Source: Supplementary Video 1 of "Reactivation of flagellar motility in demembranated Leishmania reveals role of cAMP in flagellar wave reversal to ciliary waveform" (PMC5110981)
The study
The authors strip the membrane from promastigotes (the flagellated form) of the parasite Leishmania donovani with detergent, then supply ATP and other molecules from outside, to study what controls the beating of the flagellum.

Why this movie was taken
It belongs to the basic description of the detergent-extracted model. Wild-type L. donovani (strain AG83) were treated with 0.1% Triton X-100 to remove the membrane and filmed with no ATP added, at room temperature (about 24 °C). It is a single wide field of many cells, each with a cell body and a flagellum, seen by differential interference contrast (grey, no fluorescent marker) with a 40X objective. Scale bar 50 µm. No clock is printed. The supplement gives playback as 1/20 of real time at 10 frames per second, but the methods describe wide-field videos as 15–20 frames per second for 2 s, so the real frame interval is unsure. Some frames in the file are repeats.

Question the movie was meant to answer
What do the cells and their flagella do after membrane removal, when no ATP has been supplied?

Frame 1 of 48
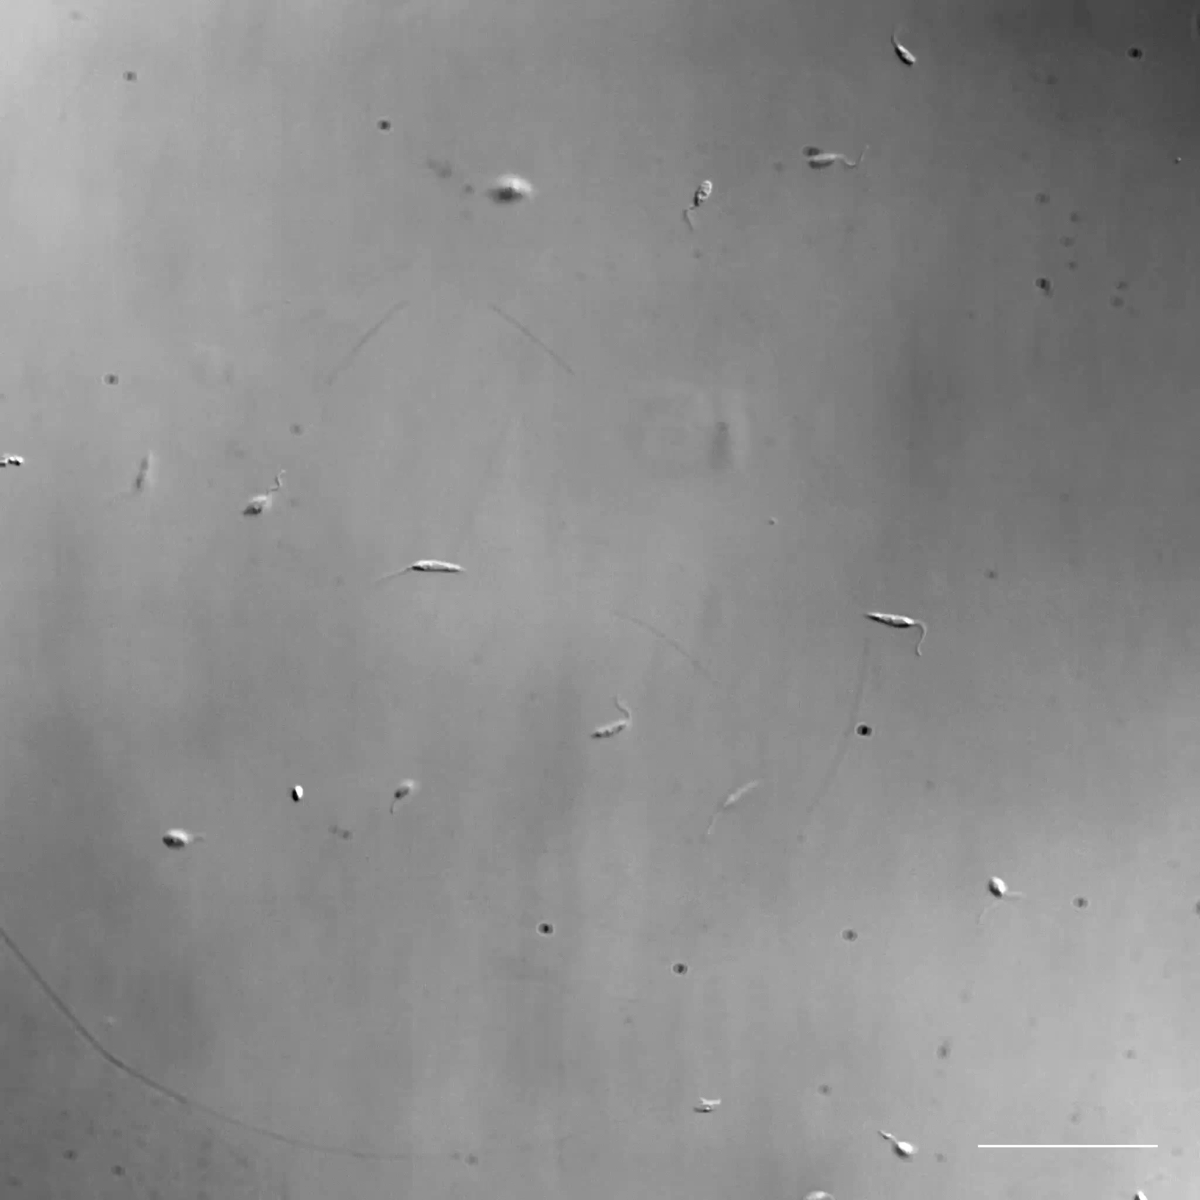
Each *Leishmania* promastigote is normally a cell body with a single flagellum emerging from its anterior end. From other work, that flagellum contains a 9+2 microtubule axoneme flanked by a paraflagellar rod. Dynein arms hydrolyse ATP to slide neighbouring doublets, and structural links turn the sliding into bends. In live promastigotes, waves running from tip to base pull the cell forward flagellum-first, while asymmetric base-to-tip strokes reorient it. Triton should open the membrane and let ATP, ions and small regulators wash out, leaving the motor exposed to whatever the bath supplies. With no ATP added, the movie asks whether the axoneme retains any drive of its own.

The extracted cells still hold together: bodies remain attached to flagella, and several keep a slender spindle shape about 15 µm long, probably supported by the microtubule corset beneath the former membrane. Others are ovoid, which could reflect the treatment or natural variation. One small ovoid cell carries two thin processes, possibly an old and a new flagellum before division. Flagella differ from cell to cell: one central cell's is nearly straight, its neighbour's is kinked, and another's hooks sharply near the body. These bends could be shapes locked by ATP-free dynein cross-bridges (rigor), passive curvature, or moments in a residual beat; a single frame cannot separate them.

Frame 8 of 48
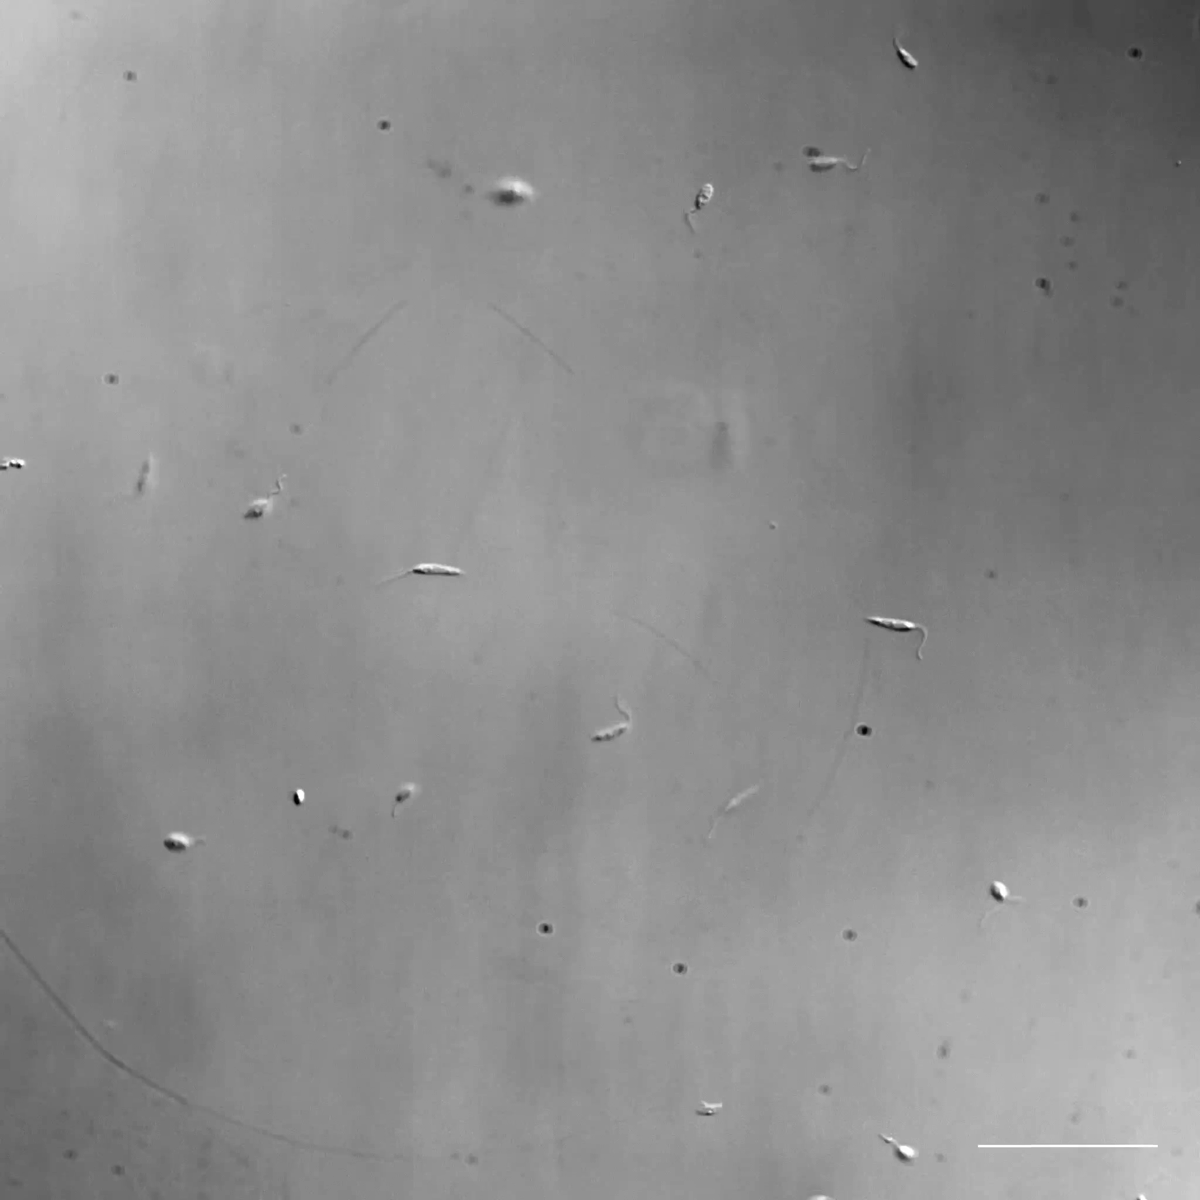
The extracted flagella show no beat: each one keeps its own bend, with no wave travelling along it. The spindle cell's hook near the body, its neighbour's kink and the nearly straight flagellum of the central cell are all unchanged. This weakens the residual-beat reading of these curves, but only a little, because the pictures in between repeat the first and this is the first new view. Live promastigotes beat at about 20–25 Hz (PMC7595685), one cycle every 40–50 ms. On the methods' timing at least a whole cycle could have passed; on the supplement's, less than half of one. Many flagella keeping separate shapes at once still argues for stillness.

The bodies do shift, by about 1 µm, but all in the same direction wherever their flagella point, and without clear rotation. Swimming cells would scatter along their own axes, so this is passive drift of the fluid or stage.

Loss of ATP through the opened membrane probably stops dynein cycling, so doublets no longer slide. Rigor cross-bridges might hold the bends, but a stiff, passive axoneme and paraflagellar rod would look the same. Detergent damage to the motor also remains possible, since only adding ATP back would show that it still works.

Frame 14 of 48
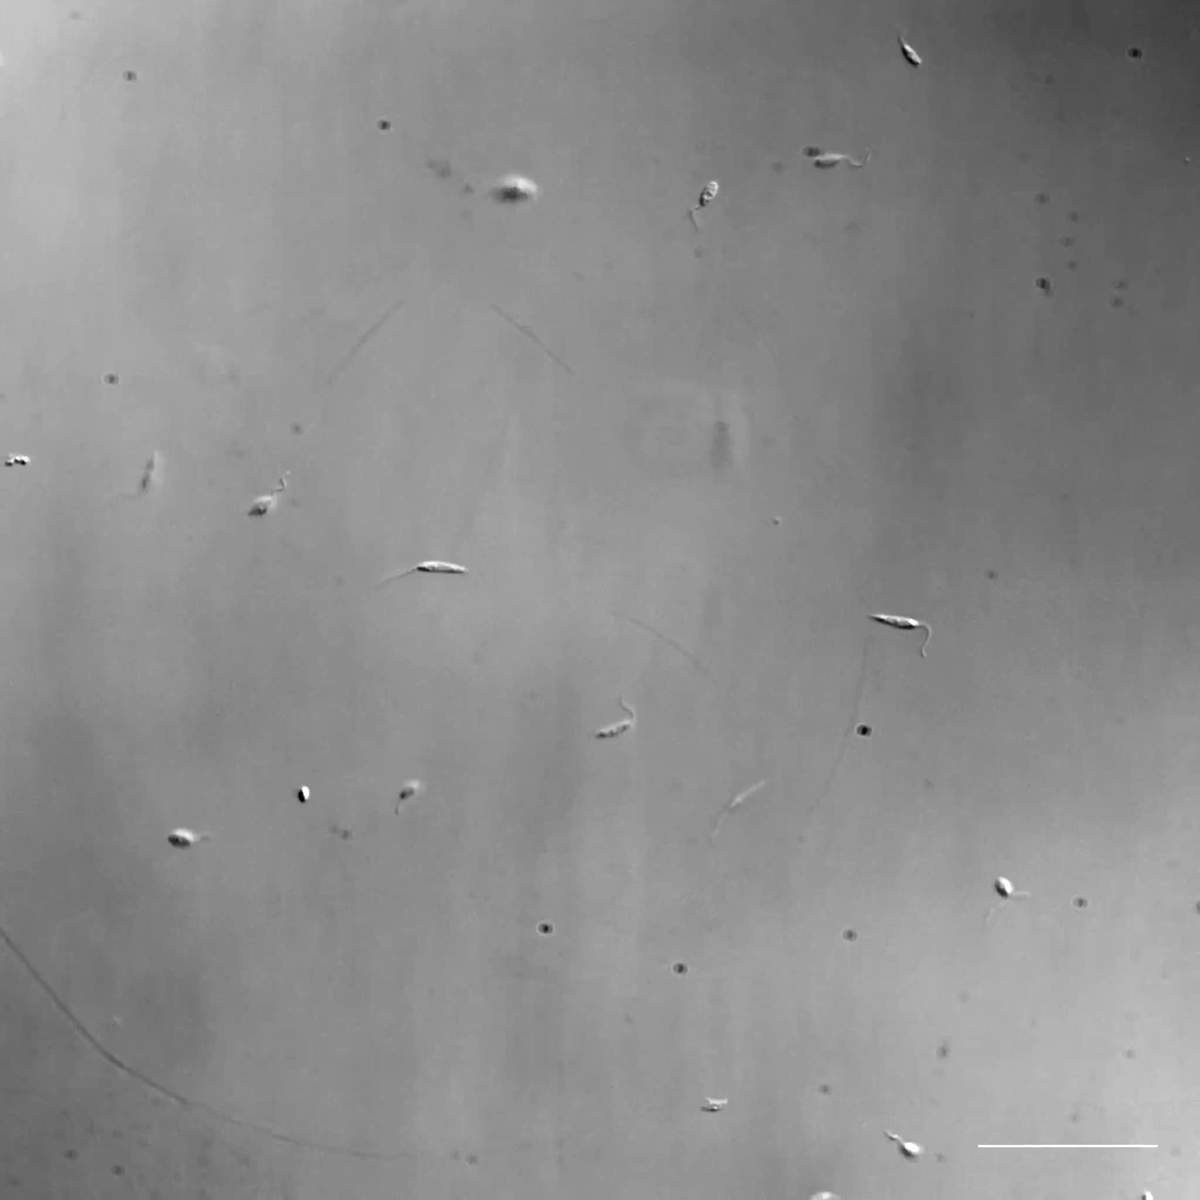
The axonemes remain inactive: no new bend starts and no wave travels along any flagellum I can resolve, while the spindle cell keeps its near-body hook and the ovoid cells their kinks. Two new views add to the record. Allowing for repeated pictures, the fastest timing still covers less than one full beat of a live cell since the start, and the slower timing about five to nine, so a residual normal beat is unlikely only if the slower timing is right.

The roughly 1.5 µm displacement is again passive, because the flagellated cells move in the same direction and by about the same amount as a compact body with no visible flagellum and a small free particle. One short spindle cell near the edge of the field also turns by about 5° while its flagellum keeps its curve, so that turn is probably slow tumbling in the fluid.

The persistence of the bends refines my earlier note. A purely elastic flagellum this thin should recoil in milliseconds to tens of milliseconds by a rough estimate, so a passive axoneme fits only if the bend is its resting shape. Otherwise something holds it, possibly ATP-free dynein cross-bridges. The movie cannot separate these.

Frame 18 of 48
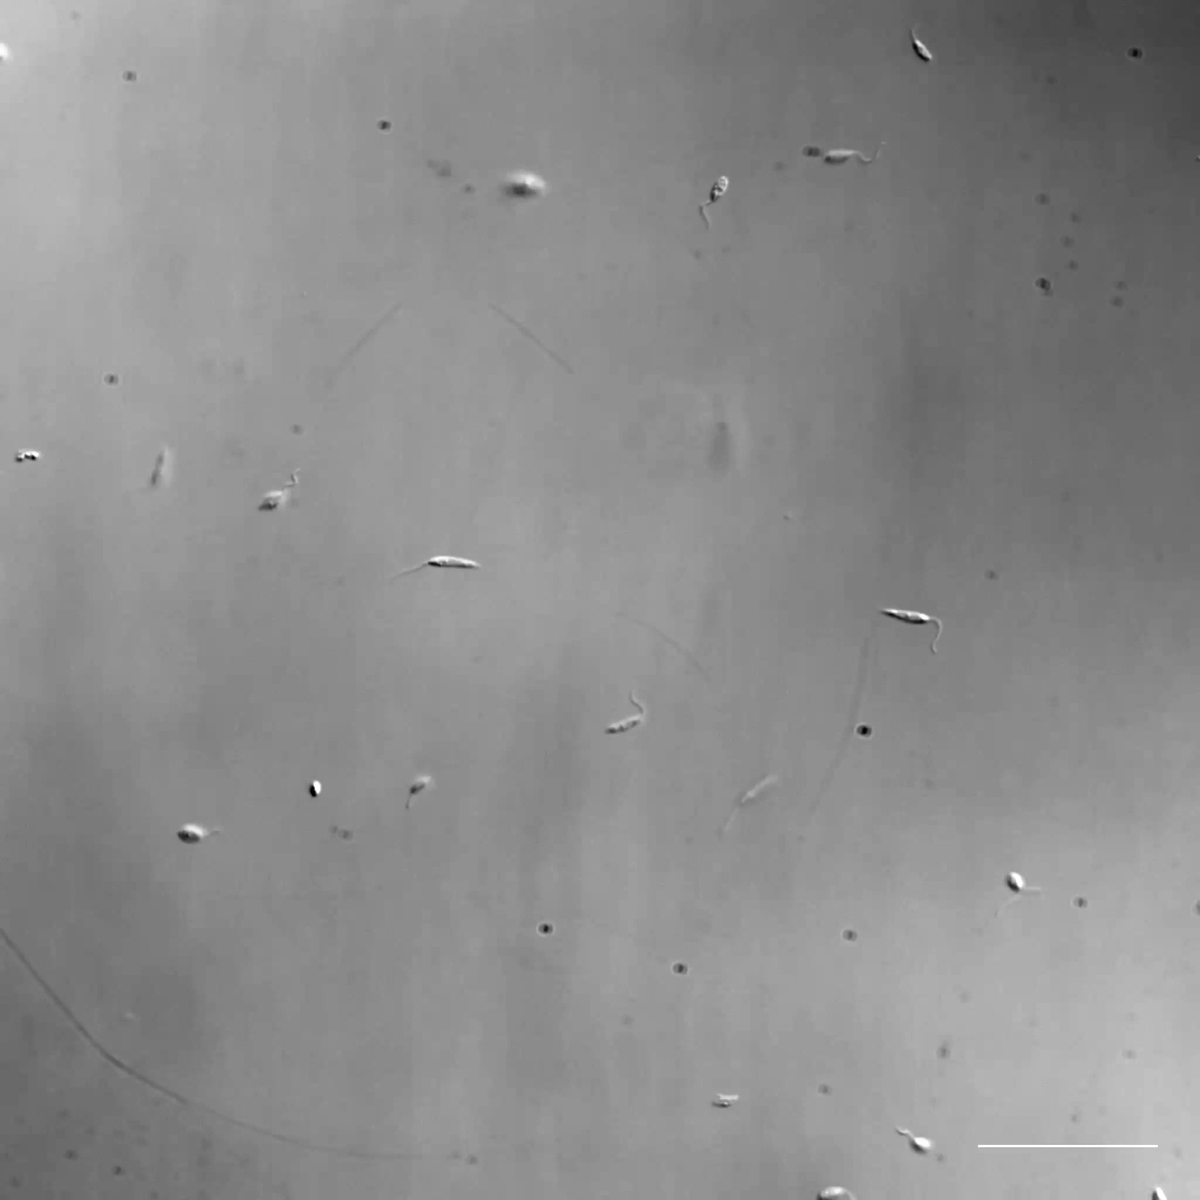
The extracted cells are still being carried rather than swimming. Everything in suspension moves in one direction, most cells by about 3 µm, more than twice the previous distance over the same number of new views, yet each flagellum keeps its shape. The nearly straight and the hooked spindle cells show this best. Their flagella point in opposite directions, so the first travels body-first and the second flagellum-first, without either turning or passing a bend along its axoneme. Flagellar thrust would have separated them, and the small free particle keeps pace with both.

A large out-of-focus body, at another depth, moves in the same direction but only about three quarters as far (roughly 2.5 µm). Objects held on one moving stage would all shift equally, so the liquid itself is probably flowing, faster at some depths than at others.

Cells suspended in such a flow travel with it and feel little drag along the flagellum, so the unbent shapes say little about stiffness. Without ATP, dynein probably drives no doublet sliding; whether rigor cross-bridges or resting curvature keeps the bends stays unresolved.

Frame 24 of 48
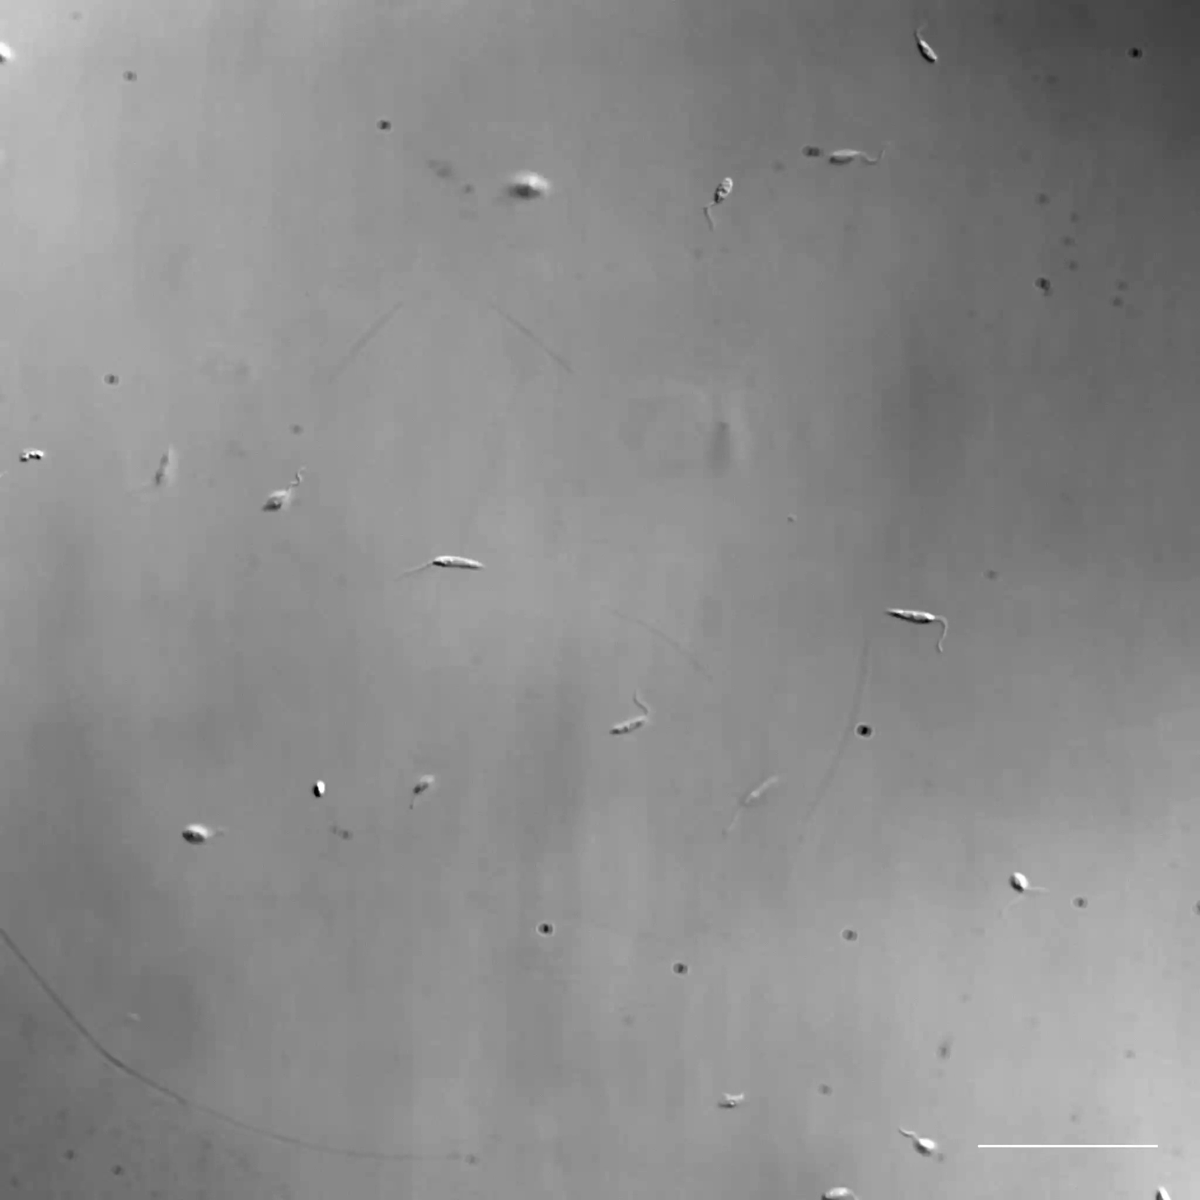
The axonemes stay inert: with no ATP supplied, none starts or passes on a bend, and each keeps its hook, kink or near-straight line. By now even the fastest timing covers about one beat of a live cell, the slower ones roughly ten or more. The whole suspension, including cells at different depths and the compact body without a visible flagellum, is carried about 1.2 µm in one direction and has nearly come to rest by the last new view. All cells slow together whichever way their flagella point, which fits a slackening flow rather than any change in their own activity.

The variety of fixed shapes is perhaps more telling. If these axonemes had simply relaxed to a common resting curvature, I would expect them to look more alike. In sea urchin sperm, sudden ATP removal traps bends as "rigor waves" through dynein cross-bridges. Something similar may operate here, though uneven detergent damage or cell-to-cell variation could also explain the differences.

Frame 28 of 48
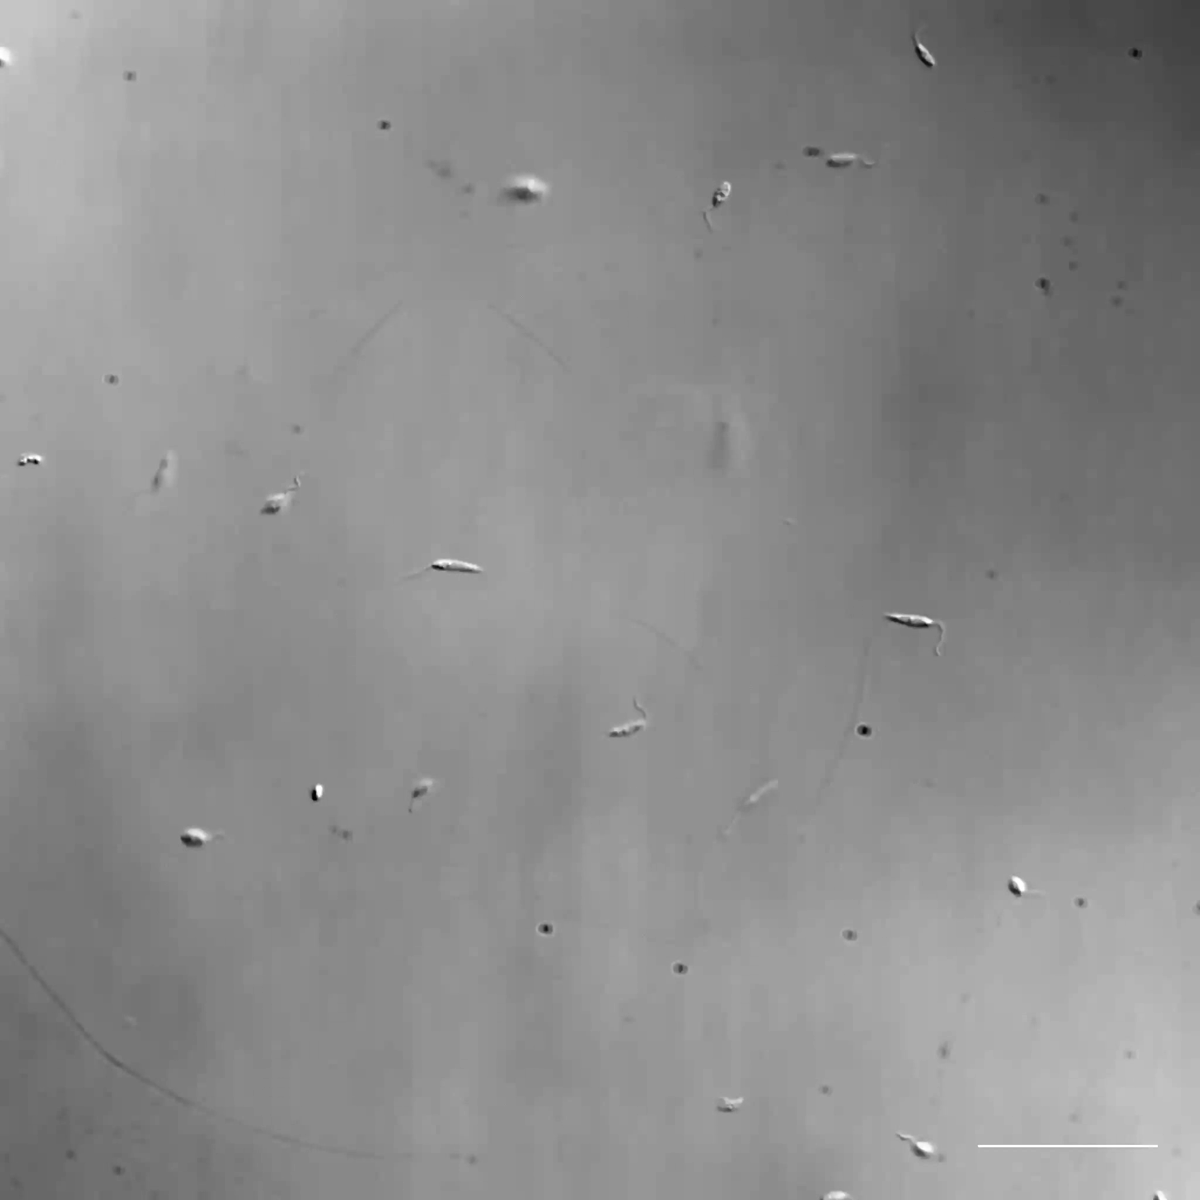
The extracted cells still show no sign of swimming, and most flagella keep their previous shapes, including the hooked spindle cell and the kinked cells. The suspension now drifts largely back the way it came, by about 1.2 µm spread over two new views. Every cell reverses together, whichever way its flagellum points and without turning round, so the fluid has changed direction rather than the cells. Cells steering themselves would each have needed an asymmetric base-to-tip stroke, and none is seen.

One flagellum needs caution: the spindle cell beside a dark speck, near the top of the field, loses sight of its upturned outer end. Tilt out of focus or video compression could hide it, since other faint flagella also weaken. With no successive bend visible, I would not call it a beat.

Sparse sampling could in principle freeze a regular beat near 20 Hz, but many cells would need matching rhythms and no net swimming. Stalled dynein without ATP remains the likelier explanation, though what holds the bends is still unresolved.

